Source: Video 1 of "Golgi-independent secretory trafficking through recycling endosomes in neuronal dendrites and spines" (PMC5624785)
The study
The authors use cultured rat cortical neurons to follow newly made synaptic membrane proteins after they leave the endoplasmic reticulum (ER). The protein is fused to self-associating FM domains that hold it in the ER until a drug, DDS, separates them and allows exit.

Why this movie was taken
It follows protein released from the ER of a dendrite. A live neuron expresses the AMPA-type glutamate receptor subunit GluA1 fused to FM domains and to mEOS3.2, which is converted from green to red by 405 nm light. Green is described as total GluA1; red is photoconverted GluA1. A segment of dendrite was photoconverted between frames 1 and 2, so red in the first frame precedes conversion; DDS was added right after frame 2. In this file the panels are stacked: green top, red middle, merge bottom (the caption says left, middle, right). Z-stacks were taken every 10 min; the printed clock runs from -10 to 120 min. Scale bar 20 µm.

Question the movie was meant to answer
How does the distribution of the photoconverted GluA1, and of total GluA1, change in the cell body and dendrites over time after DDS?

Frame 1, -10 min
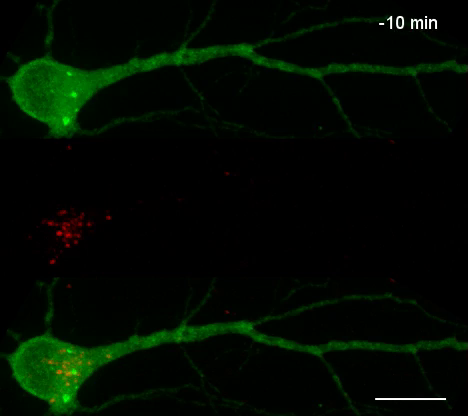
This neuron is holding its newly made GluA1 in the ER, the membrane network that runs from the nuclear envelope out through the dendrites. GluA1 is a subunit of AMPA receptors, which carry most fast excitatory transmission. Normally it folds and assembles in the ER, leaves in vesicles at exit sites, and passes through Golgi or other intermediate compartments to the plasma membrane and synapses. Neurons make exit sites in dendrites as well as the soma, but the main Golgi stacks usually lie near the nucleus, so cargo leaving a distal ER could be processed locally or travel back to the cell body. Converting one dendritic segment and then adding DDS will test this by marking where the cargo started.

Before release, total GluA1 fills the soma around a dimmer nucleus and runs almost continuously through the thick main dendrite and its thinner branches, as expected for ER-retained cargo. The few bright somatic spots are probably clumped fusion protein, though they could be cargo that escaped retention.

The photoconverted channel is nearly empty in the dendrites. Its cluster of somatic puncta precedes conversion and matches the total GluA1 pattern poorly, so it is probably autofluorescent lysosomes or lipofuscin. Later somatic signal must be judged against this background.

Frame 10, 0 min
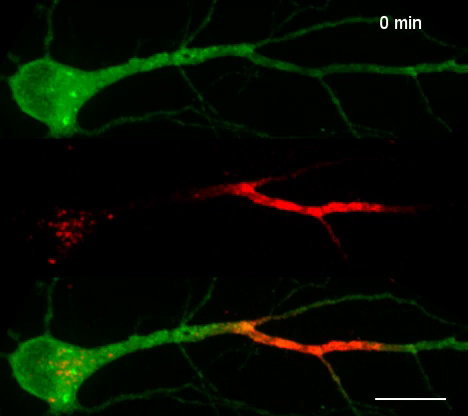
The 405 nm light has now marked one cohort of GluA1 inside the dendritic ER, and since DDS goes in only after this frame, this is where the cargo starts. Photoconverted GluA1 fills about 40 µm of the main dendrite, from the fork outward past the next branch point. It is continuous along the shaft rather than gathered into spots, as expected for protein still in the ER network.

Its edges fade over some 10-20 µm, toward the soma, further outward and into both side branches. Retained GluA1 may have diffused through the continuous ER since conversion, although stray conversion light could give the same gradient.

Unconverted GluA1 dims in the marked stretch because conversion uses up the green form, so there the "total" signal under-reports the real total. The somatic puncta keep roughly their earlier pattern, which supports reading them as background; essentially no marked GluA1 has visibly reached the soma.

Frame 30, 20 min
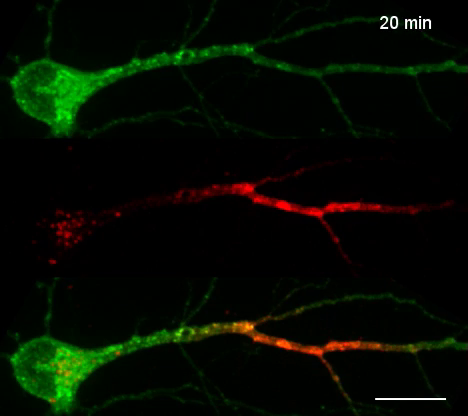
DDS has started to release GluA1: the receptor first spreads within the ER, then gathers into spots as cargo begins to exit. By 10 min the marked GluA1 has extended smoothly both toward the soma and outward, and by 20 min its faint edges lie roughly 10-15 µm further along the shaft. Spread both ways suggests diffusion through the continuous ER, probably eased by separation of the FM domains, rather than transport in one direction.

Between 10 and 20 min, total GluA1 becomes punctate along the dendrite. Spots near the fork carry both marked and unmarked protein, so cargo from the two pools is collecting together, probably at ER exit sites or in intermediate compartments; the frames cannot tell which. The soma concentrates GluA1 beside the nucleus, where Golgi usually lies, and its large bright clumps are gone, favouring the earlier reading of clumped fusion protein.

Marked GluA1 has not clearly reached the soma, where the background puncta look similar.

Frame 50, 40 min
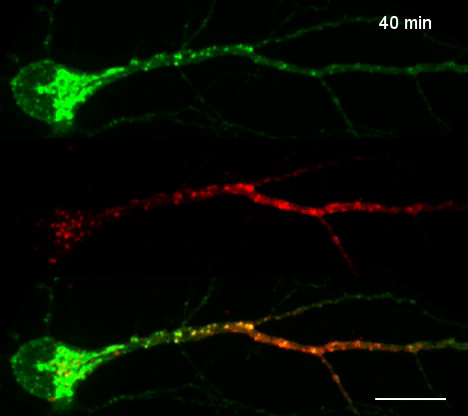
The neuron is moving GluA1 from its ER into compact compartments along the secretory pathway. By 30 min, and more strongly by 40, somatic GluA1 condenses into a bright network beside the nucleus, with strands reaching into the base of the main dendrite, while the nuclear rim and diffuse signal dim. That shape fits Golgi filling, though no Golgi marker confirms it. Dendritic GluA1 also becomes more punctate as the diffuse shaft signal falls.

Marked GluA1 now forms spots well outside its starting segment, between the fork and the soma, and many coincide with total-GluA1 spots. Several spots near the first side branches persist from 30 to 40 min, favouring stationary exit sites or intermediate compartments that collect cargo diffusing through the ER; vesicle movement between time points remains possible. Marked protein also extends farther outward, so spread is still bidirectional.

Faint marked signal now reaches the dendrite base and its bright strand, but the background puncta still hide any clear arrival in the soma.

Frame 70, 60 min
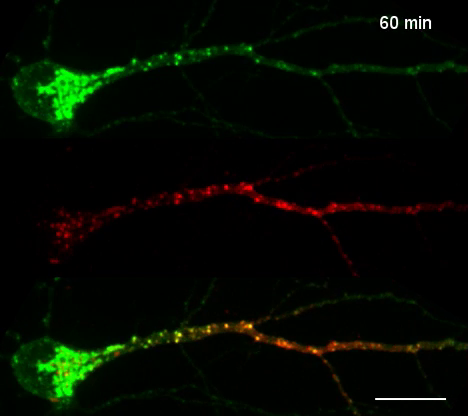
The neuron keeps draining GluA1 from its ER into compact carriers or compartments, and the marked cohort is mixing further into the dendrite toward the soma. From 40 to 60 min marked GluA1 falls by roughly a quarter in its starting segment and also just on the soma side of the fork, stays level near the first side branches, and rises by about a quarter in the 20 µm of dendrite nearest the soma. Bleaching alone would not produce that opposite change, so protein has redistributed.

Between soma and fork, the spots that hold both marked and unmarked GluA1 stand out more strongly, while the diffuse shaft and thin-branch signal weakens. The group near the first side branches is still in place at 60 min, strengthening the case for stationary collecting sites. A marked spot in the outer side branch lasts to 50 min and has lost about half its signal by 60, so some of its cargo dispersed or moved on.

Marked GluA1 now runs along the strands at the dendrite base and adds a faint haze in the dendrite-side part of the Golgi-like network, in gaps between the background puncta. The puncta dim while this haze grows, so it is probably early arrival of dendritic cargo. Total GluA1 in the network stays bright; deeper in the soma the puncta still prevent certainty.

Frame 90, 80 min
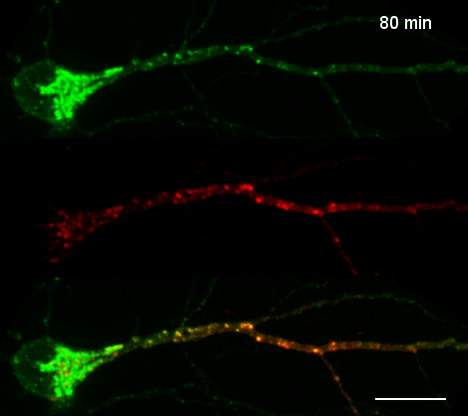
The neuron now seems to be past the peak of cargo collection in the dendrite between soma and fork. Distinct GluA1 spots remain there at 70 min, but by 80 several have dimmed in both the marked and total signals, and one between the first side branches and the fork is largely gone. The collecting sites are probably emptying as ER supply falls and carriers leave. The group near the first side branches is still recognisable.

Marked GluA1 strengthens along the bright strand at the dendrite base, by roughly a quarter since 60 min, matching the total-GluA1 strand. This supports dendritic cargo entering the Golgi-like system that extends from the soma. The faint haze in the dendrite-side part of the network holds steady, and arrival deeper in the soma remains masked by background puncta.

Cargo is also still collecting further out: the site in the outer side branch that had dimmed at 60 min brightens again by 70 and stays bright at 80, as if one stationary site partly emptied and refilled, and the spot just beyond the fork gains total GluA1. Between the first side branches and the fork, GluA1 outlines the shaft edges somewhat more than at 70 min, but a similar outline was present at 60. Without a surface label this is weak evidence for delivery to the plasma membrane; peripheral ER or vesicles are equally possible.

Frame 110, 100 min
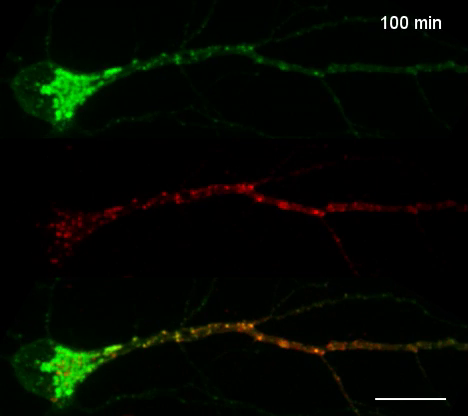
The neuron continues slow GluA1 traffic, with its Golgi-like somatic network still filled and collecting sites still active along the dendrite. The network and its strands keep their shape, but total GluA1 there dims by about a tenth from 80 to 100 min. The dendrite dims by a similar fraction, so bleaching and export to the surface cannot be separated, and the persistent shape need not mean that arrivals balance departures.

Between the dendrite base and the fork, the diffuse signal thins while spots holding marked and unmarked GluA1 remain distinct. The main spot near the first side branches loses roughly a third or more of both pools between 80 and 90 min, then holds at 100, whereas spots at and beyond the fork stay bright at 90. Such unequal change is not bleaching; some sites have partly emptied without disappearing, which fits stable sites with cargo passing through. The outer side-branch spot also dims by 90 min but remains at the same place at 100, so that site too seems to persist with a varying load.

The shaft outline near the fork has broken up into spots rather than strengthening, which weakens the surface-delivery reading. Marked GluA1 stays on the strand at the dendrite base, but somatic puncta still hide any deeper arrival.

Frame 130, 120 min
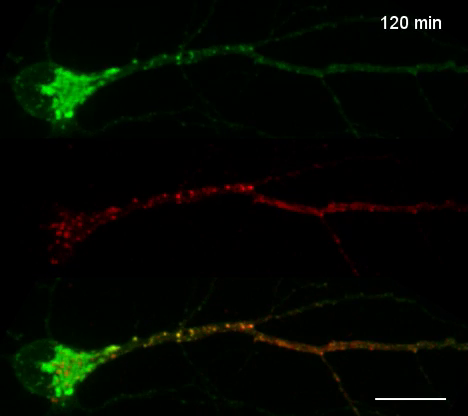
The neuron is still passing GluA1 through its dendritic collecting sites, but those beyond the fork have now lost theirs. The bright spots just past the fork and at the next branch point soften by 110 min. By 120 min marked and total GluA1 both run almost smoothly along that stretch, although these collections had been distinct in total GluA1 for roughly an hour. In the last 10 min the spots lose a quarter to a half of their contrast while marked signal in the stretch falls by less than a tenth, so much of their cargo probably spread locally rather than travelling far. The smooth signal could be ER, small carriers or receptor in the plasma membrane, which only added labels would separate.

Toward the soma, the group near the first side branches still holds both pools, now as sharper spots on a dimmer shaft, and spots at the fork also remain, supporting long-lived sites there. The Golgi-like network and its strand keep their shape but dim by about another tenth or more, from export, bleaching or both.

Two hours after release, the dendrite keeps a little under half of its starting marked signal, spread both ways from its origin; some of the loss may be bleaching. Some marked GluA1 has probably entered the dendrite-side part of the somatic Golgi-like system, where haze between the puncta is clearly above its level at 0 min, but the background leaves the amount deeper in unknown.

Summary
The neuron holds FM-tagged GluA1 in an ER that runs continuously from the nuclear envelope into the dendrites, and DDS lets it leave. At -10 min GluA1 is diffuse through the soma and shafts. At 0 min conversion marks one dendritic cohort. By 20 min this cohort has spread both ways, probably by diffusion within the ER, while marked and unmarked GluA1 begin gathering into shared spots, probably exit sites or intermediate compartments. From 30-40 min somatic GluA1 condenses into a Golgi-like network with a strand in the dendrite base, as the nuclear rim and shafts dim. Marked GluA1 reaches that strand by 30-40 min and builds up there until about 80. Spots between soma and fork are strongest around 60-70 min, then partly empty; several persist to 120, while those just beyond the fork disperse. The system therefore seems to combine ER diffusion, local collection in dendrites and probable delivery to the somatic Golgi. No compartment or surface marker confirms these identities.

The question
Total GluA1 shifts from diffuse to a bright perinuclear network and dendritic spots (compare -10, 20 and 60 min). The network is brightest at 40-60 min, then keeps its shape but dims by about a quarter by 120; the dendrites dim too, so export and bleaching are not separated. Photoconverted GluA1 spreads both ways, becomes punctate mainly between fork and soma, and reaches the dendrite base, yet a little under half the starting signal is still in the dendrite at 120 min. In the soma, haze between the background puncta roughly doubles from 0 to 50-60 min and then levels off, mainly on the dendrite side, so some arrival is likely; puncta present before conversion mask the rest. Unconverted protein under-reports the total in the marked segment. In the companion recording, where somatic ER was converted instead, marked GluA1 stayed mostly in the soma and barely rose in the dendrites, although unmarked spots formed there. That fits local loading of dendritic spots, but it is one other cell. Without a no-DDS control, how much spread needs release is unknown.

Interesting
First, collecting sites stay in place while their load varies. Spots near the first side branches, at the fork and elsewhere on the thick shaft last from 20-40 to 120 min, and one in the outer side branch dims at 60 and brightens again by 70. Other work finds more complex ER at branch points (PMC4595659), but here the spots are not confined to branches, and the one at the branch beyond the fork is lost. Moderate confidence in persistence, low in identity, since 10 min sampling could miss exchange. Test with Sec31, ERGIC and Golgi markers, faster imaging and local bleaching.

Second, collections beyond the fork are lost by 120 min, but most of the marked signal stays there as a smooth pool. Cargo may spread into nearby carriers or the surface, or fall back into the ER. Low confidence from one dendrite and one late change. Test with a surface label and many dendrites.

Third, the Golgi-like network persists from about 40 to 120 min, with a strand reaching into the thick dendrite; in rodent neurons the somatic Golgi ribbon appears to extend into the primary dendrite (PMC7726432). Somatic export may be slow, or partly offset by continuing input. Confident of the persistence, unsure of the cause. Test with a Golgi marker, by photoconverting the network to time its loss, and with surface labelling.

